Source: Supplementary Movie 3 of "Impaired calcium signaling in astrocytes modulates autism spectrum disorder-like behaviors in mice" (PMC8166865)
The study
The authors use mice lacking IP3R2, a calcium-release channel of internal stores, to ask what astrocyte calcium signalling does in the medial prefrontal cortex (mPFC) and in behaviour, and which astrocyte-released signals are involved.

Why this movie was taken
It is one of four matched movies (IP3R2 wild-type or knockout, with CNO or with control solution, ACSF); this one is wild-type with CNO. It is two-photon imaging of an acute mPFC slice from an adult male mouse. Astrocytes express hM3Dq, a Gq-coupled receptor activated by the drug CNO, and ATP1.0, a green membrane sensor that brightens when it binds extracellular ATP. The frames are greyscale, one panel, taken here to be the sensor signal. A glass pipette near the target astrocyte delivers 10 mM CNO in a 200 ms pressure pulse. Frames are 256 × 256 pixels. The methods give 0.129 s per frame and recording from 60 s before to 60 s after the pulse, but the interval in this 151-frame file and the pulse frame are not stated. No scale bar or clock is given.

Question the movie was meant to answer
Does the extracellular ATP signal around a wild-type astrocyte change when CNO is applied locally, and if so when and where?

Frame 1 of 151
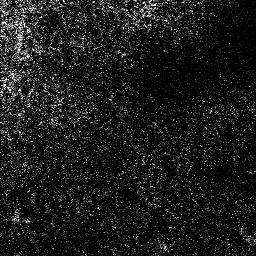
The astrocytes in this mPFC slice are probably at rest, with little ATP outside them, although the pulse frame is not stated and a single frame gives no baseline to compare against. Each astrocyte spreads fine processes among synapses and vessels. When a Gq-coupled receptor is activated, phospholipase C makes IP3, which opens IP3R2 on the endoplasmic reticulum and releases stored calcium. In other work, astrocytes then release ATP, by routes still debated (vesicles, lysosomes, channels), and ectonucleotidases soon break it down toward adenosine.

Here CNO will drive that pathway through hM3Dq in wild-type cells with IP3R2 intact, and ATP1.0 on the membrane will report any ATP reaching the extracellular space. It does not report calcium, so the upstream steps must be inferred.

The sensor signal is dim, grainy and unevenly spread, stronger in neuropil along two edges of the field and weak in a broad dark zone beside it. This more likely reflects uneven sensor expression and depth than ATP gradients; the dark zone could be a pipette shadow, a vessel or poorly expressing tissue. No soma or branching arbor can be outlined, so the target astrocyte cannot be identified. The test is whether ATP1.0 brightens above this level, and where it starts.

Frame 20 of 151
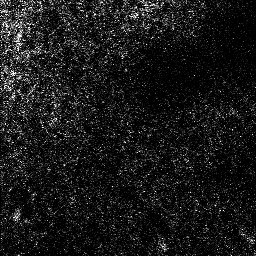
The astrocytes show no detectable release of ATP over this interval: ATP1.0 stays at its starting level throughout the neuropil, with no patch brightening beyond frame-to-frame flicker and nothing spreading. This is the baseline the first frame could not provide. It fits tissue not yet reached by CNO, although with the pulse frame unstated, a delay between receptor activation and release, or release too small to rise above the noise, cannot be ruled out.

The same small sensor-bright patches and the same dark zone persist in place. Extracellular ATP released in a burst would normally spread and be broken down within seconds to tens of seconds, so this fixed pattern supports the earlier view that it mainly reflects where cells carry the sensor, and how deep they lie, rather than standing ATP gradients. Those patches are probably sensor-rich membrane, perhaps clustered astrocyte processes, but no whole cell can be traced. Steady ATP1.0 says nothing directly about calcium inside the astrocytes.

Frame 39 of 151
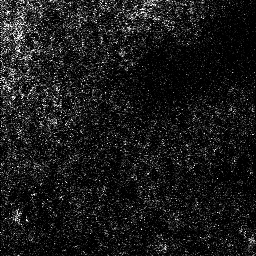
The astrocytes still show no detectable ATP release: ATP1.0 holds its baseline across the neuropil, and the most variable region, the sensor-rich neuropil at one side, only rises and falls within the flicker between neighbouring frames, without a lasting gain or a spreading front. The same sensor-bright patches and dark zone stay in place, so the slice is also not visibly displaced, as a pressure pulse might do, though a gentle one need not move it.

If this file samples the full two minutes evenly, the pulse would fall near its middle and this would still be unstimulated tissue, but that timing is a guess. Resting ATP is probably kept low by ectonucleotidases balancing slow leak. Brief spontaneous release is known from other work with ATP sensors; none stands out here, although small events could be lost in this noise. The longer steady baseline would make any later sustained rise easier to attribute to CNO.

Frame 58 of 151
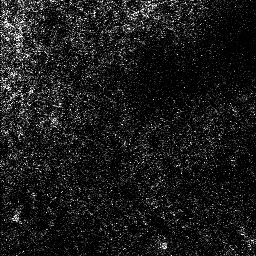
The astrocytes still show no detectable ATP release: ATP1.0 stays at its baseline through frame 58, with no lasting rise in any part of the neuropil and no front spreading from a source. One small sensor-rich patch beside the strongly expressing neuropil looks brighter around frame 42 but is back to its usual level by frame 45, and another near the edge of the field looks slightly stronger now. Both changes are within the flicker of so few photons, so neither can be called a spontaneous release event.

The sensor also shows no obvious fading, so bleaching is probably not hiding a slow rise. Either CNO has not yet arrived, or the hM3Dq-to-IP3R2 pathway has not yet driven enough release to outpace ATP breakdown. The sensor cannot separate these, because calcium could already be rising inside the cells without changing ATP1.0.

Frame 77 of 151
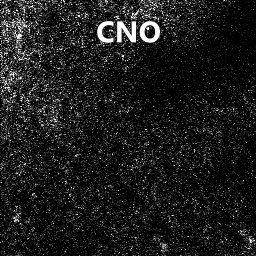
The astrocytes are now being given their stimulus but show no detectable ATP release yet. The CNO label appears between frames 74 and 77, presumably marking the pulse, and ATP1.0 in the neuropil is still at baseline. A small point in the strongly expressing neuropil looks sharper in frames 74 and 77, but it is already there before the label and is no larger than the flicker, so it is not evidence of a response.

The label sits near the middle of the file, which supports the guess that the movie covers the full two minutes. The steady sensor signal until now is therefore probably a true pre-stimulus baseline, making earlier hidden activation by CNO unlikely.

CNO must still diffuse to hM3Dq, and IP3 must build up and open IP3R2 before calcium can drive release. In other work, Gq-driven astrocyte calcium rises take seconds or longer, so an unchanged sensor here is expected and does not argue against a response. The tissue also shows no obvious displacement, so a pressure artefact is not evident.

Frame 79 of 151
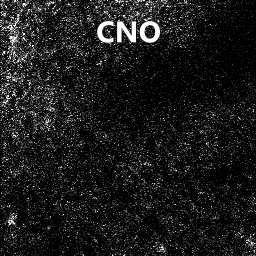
The CNO pulse has probably just reached the tissue, pushing the neuropil aside before any detectable ATP release. Between frames 78 and 79, the sensor-rich patches nearest the strongly expressing edge shift outward, while those on the opposite lower side move less, mainly away from the dark zone, which also looks larger. This uneven movement suggests local pressure from a source in or near the dark zone rather than uniform stage drift, though a tilt or focus change could contribute. My previous note probably placed the pulse slightly early: the label precedes this visible jolt.

ATP1.0 shows no clear net gain; patches that look newly bright have largely been displaced. CNO may now be binding hM3Dq, but calcium release cannot be seen. From here, brightness at a fixed place may change simply because tissue moved. Mechanical stress can itself make astrocytes release ATP, so the matched ACSF movie is needed to separate pressure from receptor signalling.

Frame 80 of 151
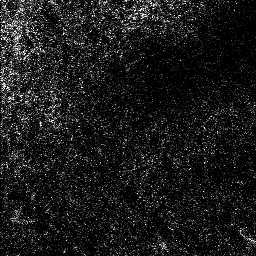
The neuropil is springing back after the CNO pulse, and the astrocytes still show no ATP release. Between frames 79 and 80, sensor-rich patches beside the strongly expressing edge return toward the dark zone, those on the opposite lower side return too, and most of the displacement is undone within one frame. This rapid reversal supports the earlier reading of local pressure and makes steady stage drift unlikely; brain tissue is soft and elastic, so it would recoil once a brief pulse ended. The CNO label has also gone.

ATP1.0 in the neuropil bordering the dark zone recovers only partly. It lost about a third of its signal when the tissue was pushed aside at frame 79 and is still roughly a sixth below its pre-pulse level, so its gain over frame 79 is tissue refilling, not release. CNO is probably diffusing and binding hM3Dq, with IP3 and calcium signalling perhaps beginning unseen. With the tissue resettling, a rise above the pre-pulse level that persists without further displacement would be convincing evidence of release.

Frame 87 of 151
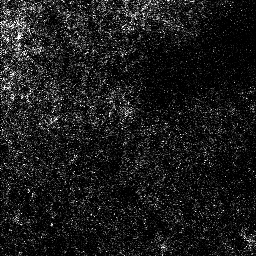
The astrocytes may now be starting to release ATP beside the dark zone. ATP1.0 brightens in the neuropil along the margin facing the strongly expressing edge. The gain is faint and scattered around frames 83 to 85, then clearer in frames 86 and 87, where a compact patch stands out in tissue that was dim at frame 80. Neighbouring sensor-rich patches have largely settled, so tissue displacement explains this less well than it did the change at frame 80, although slow refilling or refocusing after the jolt remains possible.

If the file spans two minutes evenly, this is roughly six seconds after the jolt, a plausible delay for hM3Dq to raise IP3, open IP3R2 and drive calcium-dependent release. None of those steps is visible, and mechanically triggered release could look similar. The rest of the neuropil shows no clear gain, so any ATP signal is still local; it needs to persist or spread to be convincing.

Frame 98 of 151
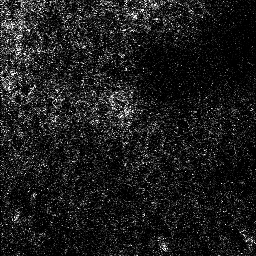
The astrocytes beside the dark zone are now probably releasing ATP faster than it is cleared. ATP1.0 climbs almost steadily from about 1.5 times its pre-pulse level at frame 87 to about 2.3 times at frame 98, in the same neuropil that began to brighten after the jolt. The responding territory also widens, from under 3% of the field around frames 82 to 87 to about 7% by frames 93 to 98. Neuropil toward the strongly expressing edge gains about 40%. The gain is largest at the centre and fades smoothly outward, as expected if ATP diffuses from a local source while ectonucleotidases remove it; no sharp front travels ahead.

Sensor-rich patches farther away stay in place without a comparable gain, so elastic recoil or field-wide refocusing is unlikely to be the cause. The bright area looks roughly ring-shaped, but its dim spots were already dim before the pulse. They are therefore fixed structures, perhaps unlabelled cell bodies or small vessels, around which ATP1.0 has brightened, and they do not outline the target astrocyte.

If the file spans two minutes, this is about 15 seconds after the jolt. Such a build-up fits continuing release through hM3Dq and IP3R2, but neither step is visible and mechanically triggered release is not excluded.

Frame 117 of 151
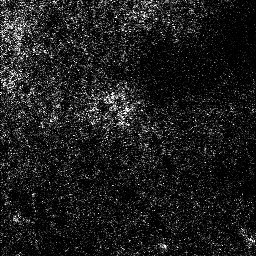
The astrocytes beside the dark zone probably continue to release ATP, but the rise is slowing. ATP1.0 gains most before about frame 100, then creeps from about 2.3 to 2.6 times its pre-pulse level by frame 117, at roughly a quarter of the earlier rate. The territory also still widens slightly, to about 9% of the field, and neuropil farther from the centre reaches half of its gain some 6 to 10 frames later than the core. This graded, delayed spread fits ATP diffusing outward while being broken down, although no sharp front travels and distant patches do not gain. Release is probably approaching balance with clearance. Slow sensor unbinding, or ADP formed from the ATP, could also prolong the signal, because this P2Y1-based sensor does not distinguish ADP from ATP (PMC10830686).

If the file spans two minutes, this is about 30 seconds after the jolt. Persistence that long in tissue that has returned to place fits sustained Gq and IP3R2 signalling better than elastic recoil, but mechanically triggered release remains possible. The main dim gap beside the brightest part stays in one place and was already dim before the pulse, so it is a fixed structure, perhaps an unlabelled soma or a small vessel. The target astrocyte itself remains unidentified.

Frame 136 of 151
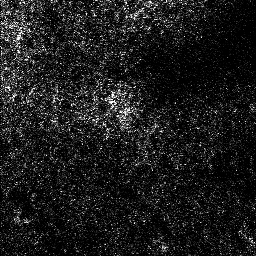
The astrocytes beside the dark zone probably still keep extracellular ATP above baseline, now close to a steady level. ATP1.0 in the core changes little over this interval, holding at about 2.7 times its pre-pulse level, while neuropil toward the strongly expressing edge creeps from about 1.6 to 1.75 times and the territory from about 9 to 10% of the field. Release and clearance are therefore nearly balanced at the centre, with slight further spread at the margin. The strongly expressing edge itself is about 5% dimmer than before the pulse. This slow fade, probably bleaching or refocusing, is opposite in direction to the ATP signal.

If the file spans two minutes, this is about 45 seconds after the jolt. A single burst would normally be diluted and broken down by then, so continuing release is likely, perhaps because lingering CNO keeps hM3Dq active and IP3R2 calcium release repeating. Slow clearance, or ADP still binding the sensor, could also hold the signal up, and ATP1.0 cannot distinguish these.

The dim gap beside the brightest part remains in the same place, as expected for a fixed soma or small vessel.

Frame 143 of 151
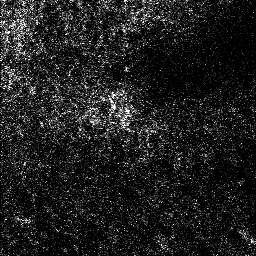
Extracellular ATP beside the dark zone may be rising again. ATP1.0 climbs from about 2.7 to about 3 times its pre-pulse level and reaches its highest value so far at frame 143. Neuropil toward the strongly expressing edge gains with it, and the responding territory grows from about 10% to at least 12% of the field. Sensor-rich patches farther away still do not show a comparable gain.

Renewed release by the astrocytes, perhaps from another round of IP3R2-dependent calcium release, is one explanation. A small focus change is another, because in frames 142 and 143 fixed structures also look different: a bright point at the dark zone's margin is at its strongest, and the small patch near the opposite corner has changed shape. The peak is therefore less secure than the rise before it.

If the file spans two minutes, this is about 50 seconds after the jolt. The dim gap beside the brightest part is still in its pre-pulse place, which fits a fixed soma or small vessel but identifies neither.

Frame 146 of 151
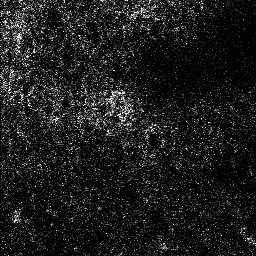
The ATP1.0 signal beside the dark zone is now falling back from its peak, although the astrocytes probably still hold ATP well above its pre-pulse level. It drops from about 3 times that level at frame 143 to about 2.6 times at frame 146, losing roughly a quarter of its gain, and the neuropil toward the strongly expressing edge dims with it.

Release may have slackened so that ectonucleotidase breakdown gains, but refocusing probably contributes. A small sensor-bright point at the dark zone's margin, present since before the pulse, almost disappears between frames 145 and 146, and a distant patch changes from elongated to compact. The cells in focus are therefore not quite the same as at frame 143, and part of both the peak and this fall may be a change of plane. The dim gap beside the brightest part is noisy in single frames but stays in the same place.

The signal that remains fits continuing release or slow clearance, and cannot show that IP3R2 is still driving it.

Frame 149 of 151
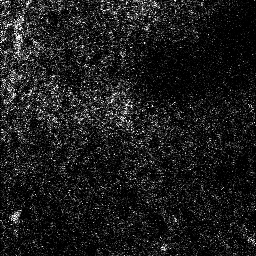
The astrocytes beside the dark zone probably still hold ATP above its pre-pulse level, but the signal keeps weakening. ATP1.0 stays near 2.6 times that level at frame 147, slips slightly in frame 148 and reaches about 2.2 times in frame 149, with the brightest core partly lost. The far neuropil does not dim with it and one distant sensor-rich patch stays bright, so this is not a field-wide loss of light.

Release may be falling behind ectonucleotidase breakdown. A shift of focus is at least as likely for the sharp drop, because fixed structures change at the same time: the dim gap beside the territory fills in while the bright neuropil around it fades, and the strip at the strongly expressing edge looks longer. ATP loss alone should dim the bright neuropil without brightening the gap. The neuropil between the territory and that edge shows no spreading front.

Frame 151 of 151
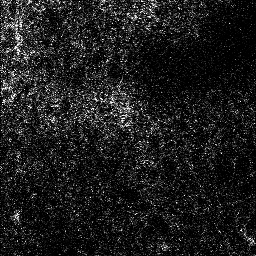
The astrocytes beside the dark zone probably still hold extracellular ATP above its pre-pulse level as the movie ends, but somewhat less than before. ATP1.0 regains only part of what it lost at frame 149, ending about 2.4 times its pre-pulse level, with a gain about a fifth smaller than around frames 131 to 140. The dim gap beside the territory remains filled in and the point at the dark zone's margin has not returned, so the plane of focus is still shifted. Whether ATP has begun to decline or different membrane is now in focus cannot be settled.

Over the whole movie, ATP1.0 stays at baseline until the jolt and rises from about frame 84, roughly 4 seconds later if the file spans two minutes. It climbs quickly for about 17 seconds, then slowly to a peak near frame 143, and weakens in the last few frames without returning to baseline. The gain spreads outward in a graded way without a sharp front. That fits hM3Dq driving sustained, local release, but IP3R2's part is inferred from the cells' genotype and not seen here.

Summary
In wild-type mPFC astrocytes, CNO should activate hM3Dq, raising IP3 and opening IP3R2 so that stored calcium drives ATP release. The movie shows only the output: ATP1.0 reporting extracellular ATP, and also ADP, which this P2Y1-based sensor does not distinguish (PMC10830686). Times assume that the file spans two minutes, about 0.8 s per frame; the jolt then falls about one minute in, as the methods describe.

Until the pulse, ATP1.0 stayed flat. The CNO label is on frames 77 to 79. At frame 79 the neuropil was pushed away from the dark zone, and it was almost back by frame 80. ATP1.0 beside the dark zone was still below its pre-pulse level at frame 80, rose above it from about frame 84 (4 s after the jolt), and reached half of its later level by about frame 91 (10 s). It climbed quickly until about frame 100, at 2.3 times the pre-pulse level, then more slowly to about 3 times at frame 143. The last frames fell to about 2.2 to 2.6 times, while fixed structures also changed, so a focus shift probably explains part of the fall and perhaps part of the peak. The responding territory widened from under 3% of the field just after the jolt to about 10% by frames 125 to 136, with the outer parts brightening later and less than the core.

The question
Yes for this slice: ATP1.0 rises after local CNO, starting in one site beside the dark zone and spreading outward in a graded way, without a sharp front. Distant sensor-rich patches show no comparable gain, so this is not a field-wide change. The tissue is back in place before the rise, so displacement does not explain it. The frame interval is unstated, and the target astrocyte cannot be outlined; the dim gaps in the territory were there before the pulse.

The matched movies show no similar bright, compact territory. Over areas of the same size, the largest gain is about 3.6-fold here. It is about 1.6-fold in wild-type with ACSF, where a larger jolt is followed by a diffuse brightening across much of the tissue. It is about 1.3-fold in knockout with CNO, where the tissue stays displaced, and 1.06-fold in knockout with ACSF. This supports a need for both CNO and IP3R2, but each condition is a single slice, and the displaced knockout slice is an imperfect comparison. Calcium was not imaged.

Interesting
First, the ATP signal does not recover within about 57 s of the jolt. Astrocytes may keep releasing ATP while CNO lingers, clearance may be slow, or ADP may keep the sensor bright. I am confident that the signal persists, but not of its cause, nor that the late dip is real. Longer recording with focus correction, added apyrase and an hM3Dq antagonist applied after the rise would help separate these.

Second, the signal spreads but stays within about a tenth of the field. This could reflect the reach of CNO, the territory of one or a few astrocytes, ATP breakdown or uneven sensor expression. Confidence in the graded spread is good, and in its limit moderate. Blocking ectonucleotidases, mapping CNO with a co-ejected dye and labelling single astrocytes would test this.

Third, the wild-type ACSF slice brightens diffusely after its own, larger jolt. Mechanical pressure makes cultured astrocytes release ATP, and Piezo1 can mediate this (PMC10830686), so part of the signal in both slices might be mechanical. That is a guess, because the ACSF tissue did not return fully to its old plane. Graded ACSF pulses, Piezo1 block and bath-applied CNO, with simultaneous calcium imaging, would test it.

